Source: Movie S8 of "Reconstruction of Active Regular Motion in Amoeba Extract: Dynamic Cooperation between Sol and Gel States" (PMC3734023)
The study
The authors prepare a cytosolic extract and an actomyosin fraction from Amoeba proteus, inject the fraction into the extract (the "in vitro amoeba" or IVA system), and study its movement and its mechanical properties, with comparison measurements in living amoebae.

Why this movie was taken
It is part of the flow measurements. A silicone elastomer chamber with a narrow channel opening into a triangular space was immersed in cytosolic extract, and actomyosin fraction was injected into it. The fraction contains 1 µm fluorescent polystyrene microspheres (the bright spots), which act as tracers of its movement; actin and myosin themselves are not labelled. The view is a single greyscale panel of the narrow channel, taken by real-time confocal microscopy. This is the fastest of four flows filmed (maximum speed given as 304 µm/s). Playback is at normal speed; the frame interval is not stated and no clock is printed. Scale bar 50 µm. No inhibitor is mentioned for this recording.

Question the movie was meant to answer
How does the speed of the actomyosin fraction vary with position across the channel at this flow rate?

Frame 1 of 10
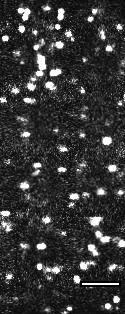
The system is an actomyosin fraction from *Amoeba proteus*, stripped of membrane and nucleus and injected into cytosolic extract inside a narrow channel. In the living amoeba, myosin II pulling on cross-linked actin contracts the stiff outer ectoplasm and drives the more fluid endoplasm forward, and material converts between gel and sol as it goes. Here the injection supplies at least part of the driving pressure, so the experiment mainly asks how the material yields to shear. A simple viscous fluid would give a parabolic speed profile, fastest at mid-channel. A filament network that holds together in the middle and shears near the walls would give a blunter, plug-like one.

The fraction already occupies the channel, since its microspheres lie across the whole visible width and length with no consistently bead-free layer at either side. Their spacing is uneven, and several sit in tight groups, including an elongated one lying across the channel in the close-up. These could be beads trapped together in network or simply stuck to one another; the spots look far wider than 1 µm, so blur or saturation also contributes. Actin itself is unseen, and one frame cannot show speed. The view spans about 415 µm across the channel but only about 165 µm along it, so at 304 µm/s the fastest beads should cross it in just over half a second.

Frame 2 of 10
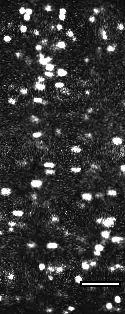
The fraction is flowing as a fast core between two slow margins. Beads in the middle advance about 15–19 µm along the channel, whereas those in the outer 65–80 µm on each side move only about 2–3 µm, nearly all by the same amount. Speed rises steeply at both edges of the core and varies less across its centre, a blunter profile than a simple viscous fluid should give. The bead group at one edge is being sheared apart, its core-side end moving well ahead while its outer end barely shifts.

Probably the cross-linked actin stays gel-like in the margins and yields in narrow bands, loosely like ectoplasm around endoplasm. The margins' uniform creep could be slow gel sliding or drift of the whole preparation.

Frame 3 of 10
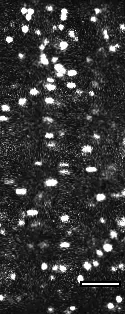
The actomyosin fraction's core is speeding up while its margins are not. Core beads that can be followed through both intervals go from about 15 to 17 µm on average, and mid-core ones now reach about 18–20 µm, whereas the outer margins still creep about 2 µm. More drive or a weaker core edge could explain this; either way the extra motion is taken up by shear at the edges rather than passed to the margins.

At one edge, two touching beads separate: the core-side one advances about 12 µm, its neighbour only about 3 µm. The group at the opposite edge has also split, so its beads were not firmly stuck together, although local network may have held them.

A closely spaced mid-core pair stays aligned over this interval, only weak evidence of cohesion, and other core beads lag at 13–16 µm, some beside faster ones. The core is therefore not a perfectly rigid plug; beads at different depths within the optical section could explain part of the spread.

Margin beads keep their arrangement yet creep about 1.5–2 µm farthest out and 3–4 µm near the core. This slight gradient suggests weakly deforming gel, rather than drift of the whole preparation alone.

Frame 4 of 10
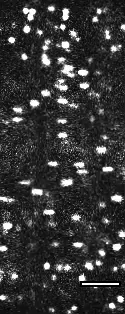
The actomyosin fraction's core speeds up again, its tracked beads going from about 16 to nearly 19 µm per interval, roughly 30% faster than at first, while the margins still creep about 2–3 µm and keep their arrangement. The beads' longer streaks along the flow agree with faster movement. The margins' indifference to a faster core fits a persisting gel-like layer that is only loosely coupled to it.

The fraction shears hardest at the core edges, where neighbouring beads part sharply. At one edge, two beads almost level across the channel advance about 3 and 9 µm. At the other, beads only about 7 µm apart across the flow advance about 3 and 12 µm. Network there probably yields in thin, local bands, although beads at different depths would also differ.

Inside the core, speed still rises more gently, from about 16 µm nearer one margin to 20–23 µm at and just beyond mid-channel. The profile is blunt and somewhat lopsided, and a closely spaced mid-core pair slips out of line by roughly 3–4 µm, so core material also deforms, more weakly, rather than sliding as a solid plug.

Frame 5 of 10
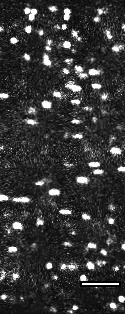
The actomyosin fraction keeps flowing as a fast core between creeping margins, its speed having levelled off. Margin beads still move about 2–3 µm. Core beads climb from about 14–16 µm near one edge to 20–23 µm at and just past mid-channel, so the lopsided profile persists.

The clustered beads at that core edge show that the shear is not simply one thin band across the channel. Two move about 14–16 µm, while one in the same cluster appears to be left behind after only about 2–3 µm, exposed as the others leave. It ends up level with, or slightly coreward of, a fast neighbour. Most likely they lie at different depths, with slow material closer to the floor or roof. A ragged gel–core boundary could also do this.

Part of the sharpest jumps in speed between neighbouring beads may therefore reflect depth, although the overall blunt profile still stands.

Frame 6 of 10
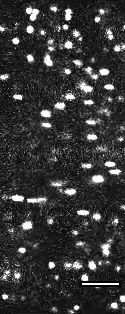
The actomyosin fraction keeps its fast core and creeping margins, the core moving perhaps a tenth faster than in the previous interval. Core beads advance about 17 µm near one edge and 20–24 µm from mid-channel toward the other; most margin beads move 2–3 µm.

The clearest new evidence is that fast and slow material overlap. The bead left behind last time creeps another 2–3 µm, while one about 14 µm nearer its own margin moves about 12 µm. Near the opposite edge, an apparently slow bead likewise has faster beads on both sides of it across the channel, and a core bead catches up with a slow margin bead without visibly pulling it along. One ragged boundary explains this poorly; slow layers near the floor or roof, imaged together with the faster interior, are more likely. Gel may therefore line more than the side margins, although any fluid also slows at a surface.

If the stated 304 µm/s is the peak of the average profile, about 20 µm per frame, frames are roughly 0.07 s apart, a spacing that the slower recordings of this experiment also give. The margins then creep at roughly 30 µm/s, and the fastest single beads exceed 304 µm/s.

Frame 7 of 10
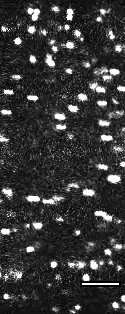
The actomyosin fraction is still in near-steady flow, a fast core between creeping margins, and the lopsided profile holds. Core beads advance about 13–14 µm just inside one margin, 17–20 µm further in and 21–24 µm just past mid-channel. They then fall to about 11–16 µm over a much shorter distance toward the other margin, where beads still creep about 2–3 µm.

Two closely spaced core beads slide apart, moving about 17 and 13 µm, so the core is deforming here too. Depth probably contributes: a few faint, blurred beads move only about 6–8 µm among sharper neighbours covering 16–20 µm, as slower material above or below the focal plane would. Another faint bead near mid-channel moves about 22 µm, so dimness alone does not identify slow material.

Most margin beads keep their spacing, but several next to the core have been creeping sideways toward it from both sides, by about 3–8 µm since the first frame. Converging streamlines or slow contraction of the network could both do this. The few frames seen probably span only about 0.4 s, too short to tell them apart.

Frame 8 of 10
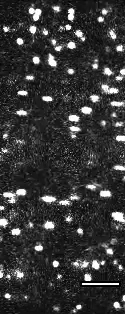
The actomyosin fraction remains in steady, layered flow. Core beads advance about 16–20 µm in the half nearer one margin, rise to 21–25 µm at and just past mid-channel, then fall through 12–16 µm toward the other margin, where most beads creep about 2–3 µm.

New evidence suggests that slow material also overlaps the core itself. A few small, round beads now stand out among fast neighbours that are stretched along the flow by movement during image capture. One has shifted only about 4 µm beside a bead that moved about 19 µm; another probably became visible when a fast bead moved off it. Their compact shape independently suggests slowness, so they are probably nearer the floor or roof, where surface drag, perhaps with a gel lining, holds material back.

This profile therefore mixes depths. The faster beads best represent the channel's interior, and slow outliers should not be read as stiff lumps within the core.

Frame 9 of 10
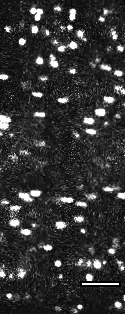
The actomyosin fraction's core surges slightly, its tracked beads going from about 19 to 21 µm per interval, while the margins creep on much as before. Core beads move about 18–23 µm in the half nearer one margin and mostly 21–26 µm just past mid-channel. Toward the other margin they slow to about 13–16 µm and vary little over the next 30 µm or so, then fall to about 3 µm within roughly another 20 µm. This shoulder and steep drop, beside a margin creeping nearly as a unit, fit a network that yields at its edge better than a parabola, although mixed depths still blur the profile.

Compact beads noted earlier among fast neighbours again creep only about 4–5 µm, one in the core where neighbours cover 20–23 µm and one on the shoulder where they cover 14–16 µm. Their persistent slowness strengthens the case for a drag-held layer at another depth.

Many core beads also shift 2–3 µm sideways toward the shoulder side, whereas beads on the shoulder run nearly straight. Streamlines may be converging slightly, perhaps because of the channel's geometry.

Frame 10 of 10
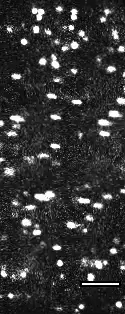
The actomyosin fraction's core eases back after its brief surge, tracked core beads falling from about 22 to 19 µm, still as a fast core between creeping margins. Core beads advance about 16–19 µm toward one margin, mostly 18–21 µm around and just past mid-channel, and 13–16 µm on the far shoulder, falling to 11 µm at its edge. Most beads in the outer 80–95 µm on each side creep only 2–3 µm, unaffected by the core's change.

A compact bead again moves about 4 µm as faster neighbours pass it, and another faint bead is probably uncovered where a fast one had sat, supporting slow material at another depth. The slight sideways drift toward the shoulder also persists.

A uniform shear-thinning fluid could flatten the core, but its shear should concentrate at the walls. Such broad creeping margins more readily suggest stiffer, probably gelled network around a yielded interior, although the walls are not visible. Without labelled actin, an inhibitor or known pressure, the beads cannot show whether myosin contraction contributes.

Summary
This cell-free system separates the contractile, cross-linking machinery of *Amoeba proteus* from its membrane and nucleus. In the living cell, myosin-driven contraction and gel–sol conversion let a stiff ectoplasm surround streaming endoplasm. Here injection supplies at least some of the pressure, and the beads report how the fraction deforms.

The fraction fills the field at frame 1. From frame 2 through frame 10 it flows as a fast core between two creeping margins. The core gains roughly 30% in speed by frame 4, then stays near that level, with a brief surge in frame 9; the margins do not follow. Core beads mostly advance 13–24 µm per frame, most margin beads 2–3 µm. Bead clusters at the core edge shear apart in frames 2–5. From frames 5–6, slow beads lie among fast ones, so slow material probably also sits above or below the core. If the peak of the average profile is the stated 304 µm/s, the sequence lasts roughly 0.6 s. The pattern suggests yielding network inside stiffer material, but neither gelation nor myosin activity is measured.

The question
The movie answers well for shape, less so for exact values. Speed is low in the outer 65–95 µm on each side, climbs steeply at the core edges and peaks just past mid-channel. Frames 2–10 show this throughout. Scaled to the stated maximum, the core moves at roughly 200–300 µm/s and the margins at about 25–35 µm/s. The profile is blunt and lopsided, with a shoulder clearest in frame 9, and its edges are sharper than a parabola's. In the study's slowest recording (41 µm/s), speed falls off gradually from mid-channel, and its caption calls this Hagen–Poiseuille flow; captions of the 82 and 155 µm/s recordings describe flow splitting at slipping interfaces. Across the four recordings the peak rises about eightfold but margin creep only about twofold, and the edges become most abrupt here. A Newtonian fluid should keep one profile shape at every speed, so this favours yielding or slip at the core edge. The core is not a rigid plug, since beads within it separate (frames 4 and 7). Mixed depths, unseen walls and the unstated frame interval prevent an exact profile.

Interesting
1. The core speeds up over frames 2–4 while the margins hold their pace. Rising injection pressure or progressive weakening at the core edge could cause this. I am confident of the speeding up, not of its cause. Recording pressure alongside the beads would separate the two.

2. Slow beads persist beside, and apparently above or below, fast ones (frames 5–10). A gel sleeve resembling ectoplasm may surround the core. I am moderately confident of slow layers, less so of gel. Optical sectioning with labelled actin, and a bead-laden simple fluid as control, would test this.

3. Several margin beads next to the core shift about 4–11 µm toward it between frames 1 and 10, from both sides, while most outer ones shift under 3 µm. The inner margins also close in, more weakly, in the slower recordings, without a clear rise with flow speed. Contraction and converging streamlines both remain possible, and confidence in either is low. Repeating the flow with myosin inhibited, at matched pressure, would separate them.

4. A bead-poor patch occupies much of mid-core in frames 8–9, and beads refill part of it by frame 10, so it appears to be carried through. Uneven bead loading is the simplest reason; entrained extract is possible. Confidence is low. Separate labels for extract and actin would show whether its composition differs.

